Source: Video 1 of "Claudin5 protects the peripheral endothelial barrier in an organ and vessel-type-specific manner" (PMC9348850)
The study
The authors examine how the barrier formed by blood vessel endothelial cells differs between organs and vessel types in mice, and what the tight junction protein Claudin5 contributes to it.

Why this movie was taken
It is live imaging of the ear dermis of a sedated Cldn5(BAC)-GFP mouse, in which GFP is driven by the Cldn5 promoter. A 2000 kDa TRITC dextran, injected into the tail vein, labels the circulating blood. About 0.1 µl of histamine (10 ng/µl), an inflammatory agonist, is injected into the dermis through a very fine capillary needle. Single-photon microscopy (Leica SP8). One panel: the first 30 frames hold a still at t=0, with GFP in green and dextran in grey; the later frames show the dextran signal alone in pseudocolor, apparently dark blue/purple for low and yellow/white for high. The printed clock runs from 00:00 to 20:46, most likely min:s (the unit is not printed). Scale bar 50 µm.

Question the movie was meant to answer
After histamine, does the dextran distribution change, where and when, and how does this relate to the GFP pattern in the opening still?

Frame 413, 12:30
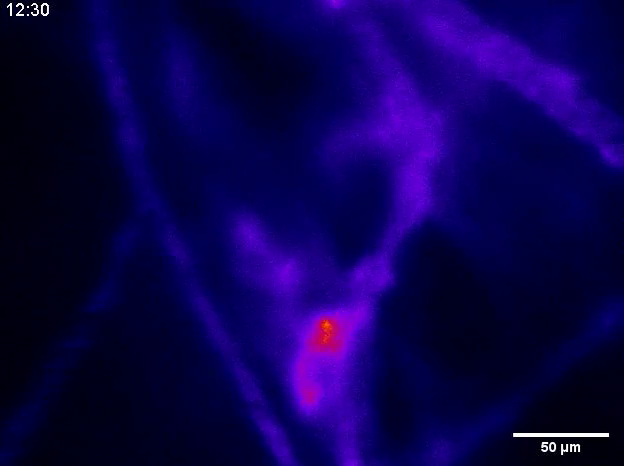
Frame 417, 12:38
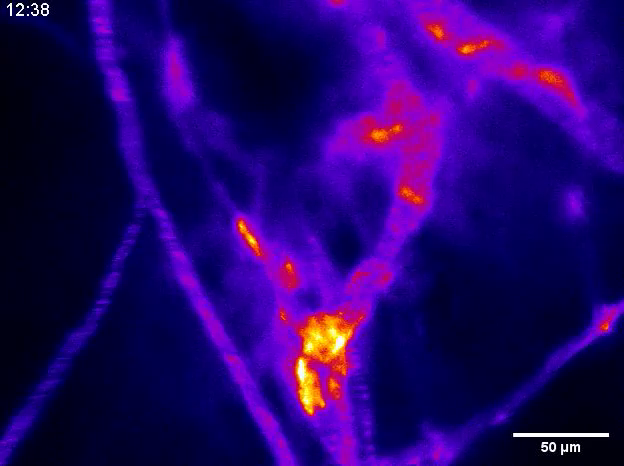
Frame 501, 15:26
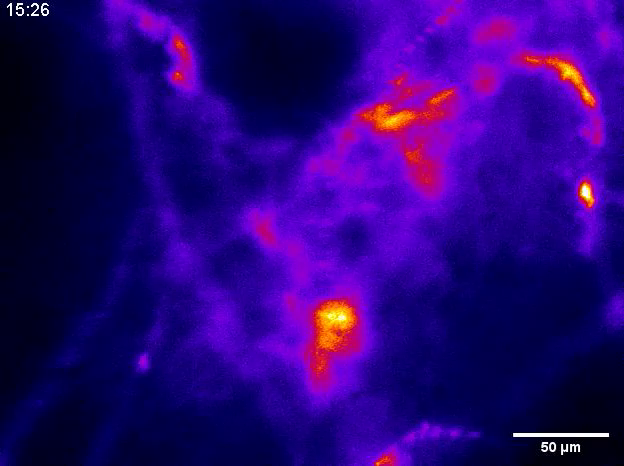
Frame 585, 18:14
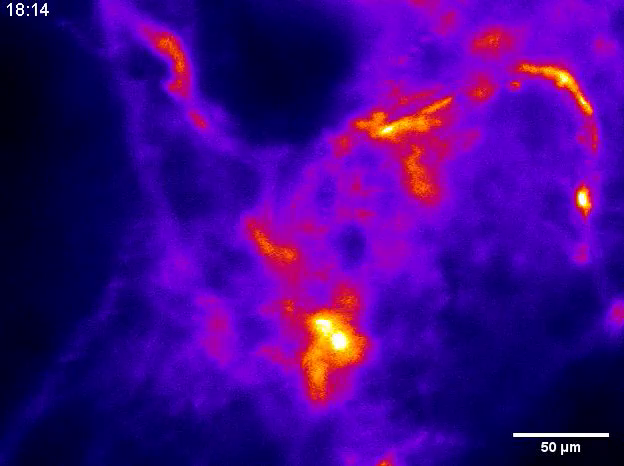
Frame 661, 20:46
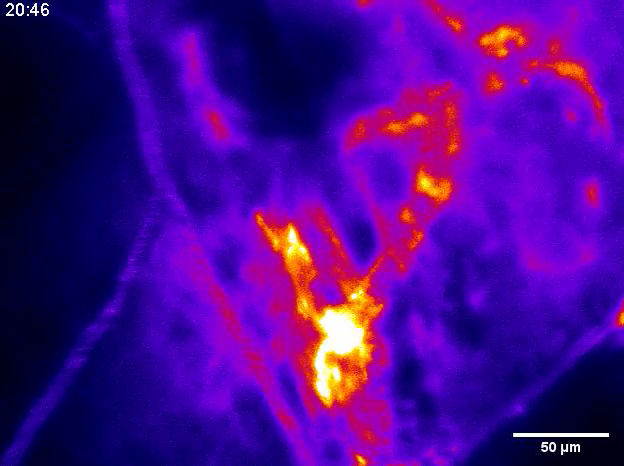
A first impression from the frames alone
Leaking venules lose their smooth filled lumen and look like thin, clumped cords. Seen: at 03:46, 08:46, 11:58 and still 12:34 both vessels are broad, fairly evenly filled bands. At 16:22, 16:58, 17:34, 20:06 and 20:46, with the arteriole in focus, the lower tributary is a narrow spotted cord and the wide venule is a chain of clumps with little distinct lumen. The notes track deposits but do not address this lumen change. Established knowledge: plasma loss raises local haematocrit and can slow or stop venular flow, and tissue pressure can compress venules. Inference: haemoconcentration, sluggish packed red cells, compression, or leukocyte accumulation could follow the leak. Rising haze and a different depth could also erase lumen contrast.

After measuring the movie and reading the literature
One leaking venule looks clumped but stays wide
After histamine two leaking venules look patchy; one keeps its full width under its spots of leaked dye, while the other looks thinner only after a change of focus, so whether it truly narrowed cannot be told from this movie.

What is missing comes first: no z-stack, endothelial or red-cell label, velocity, or late frame proved to match the early depth. The verdict is therefore firm for one vessel and open for the other.

The first reader saw two venules turn from smooth bands into thin, clumped cords. Patchiness is real in both. Thinning is rejected in the tributary and unresolved in the wide venule.

Tributary. Along its middle third brightness variation rises from CV 0.07 to 0.35, yet traced outer width is kept in 3 of 3 segments (18.0 to 18.0, 15.6 to 18.5, 13.5 to 15.6 um). The flickering column is also no narrower by the locally measured test, although a cruder version fell in the upper third (10.4 to 7.8 um). Late profiles show two rims and a dimmer centre, as expected if leaked dextran coats the wall. Tissue signal beside it rises several-fold, lowering contrast.

Wide venule. Measured at 16 positions, it is 23.2 um early, 22.4 um at 407-415 and 10.7 um at 419-441. That step coincides with a refocus lasting about 8 s, which points to focal plane and bright deposits. But it stays at 10-15 um to the end, and its flicker band is 11-16 um. I had cited one section with a restored band; most positions disagree. True narrowing keeps a probability of about 0.2.

Movement. Tributary variance exceeds a static deposit in 4 of 4 epochs, but narrowly late (7.9 and 10.6 against 5.4), with drift, and a deposit on the vessel scores as high. Full stasis is unlikely in the tributary; slowing or haemoconcentration is untested, and a fall in relative variance would fit it.

Other movie. In Video 2, 1 of 1 knockout venule stays 14-18 um through heavy leak, with streaks to 23:20. One control section falls from 15.4 to 9.6 um before haze appears, across focus changes. So heavy leak need not collapse a venule, but this is one vessel.

Paper and literature. The paper counts leak sites as concentrated extravascular dextran and uses diameter only to sort vessels. Fig. 2A stops at 650 s with the tributary broad; Fig. 4 and two supplements show no lumen change. The nearest opened work finds dilation with leak: PMC6048163 (VEGFA) and PMC4497677 (histamine).

Conclusion. Seen: patchiness, kept tributary width, a focus-linked step in the wide venule. Inferred: deposits at the wall. Probability 0.8 for the tributary, 0.6 for the wide venule. A late z-stack with endothelial and red-cell labels would decide.

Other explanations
Compression or active narrowing. Tributary: outline not narrower, about 0.04. Wide venule: about 0.2; the measured 23 to 10-15 um would fit, but the step in 8 s at a refocus favours focus, and deposits bias half-maximum width.
Full stasis: the tributary pattern keeps changing, about 0.05. Partial slowing or raised haematocrit: not testable here; about 0.25 as a contributor. A fall in relative tributary variance from about 23 to 8-11 is in its favour, though haze and focus lower it too.
Focus plus haze without wall deposits: explains the wide-venule step, not the two-rim profile or patches fixed for minutes; about 0.12.
Leukocytes: no label; about 0.05, untestable.

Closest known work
Nearest: PMC6048163 (opened, passages), same group and ear assay with VEGFA: dextran leaks, venules widen under 1.7-fold and stay dilated at 30 min; in capillaries, leak coincides with dilation and slower flow. Same: leak without narrowing. Differs: VEGFA; rims and patchy lumen contrast are not described in the passages read.
PMC4497677 (opened, passages): histamine in mouse ear, venular leak, arteries and veins dilated at 5 min; 70 kDa dextran.
Majno and Palade 1961 (in the PMC6048163 references; not opened): from established knowledge, tracer lodges in leaking venule walls; a lead only.
Left as new: only a description, in one vessel, of rims outlining a dimmer lumen; no tested mechanism.

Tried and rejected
My first reading that the wide venule regains its band at 543-579 rested on one section; 16 positions do not support it, so it is dropped. Fixed sections gave 9-14 um late tributary widths after tissue drift; replaced by traced centre lines. Local correlation as a flow index was dominated by static structure. The lower-envelope noise model was replaced by a static-deposit comparison, itself not specific. The confluence core is saturated and unfit as a control. Lumen-to-arteriole ratio not relied on because of gain and haze. Searches on compression, haemoconcentration and tracer trapping gave no close match.

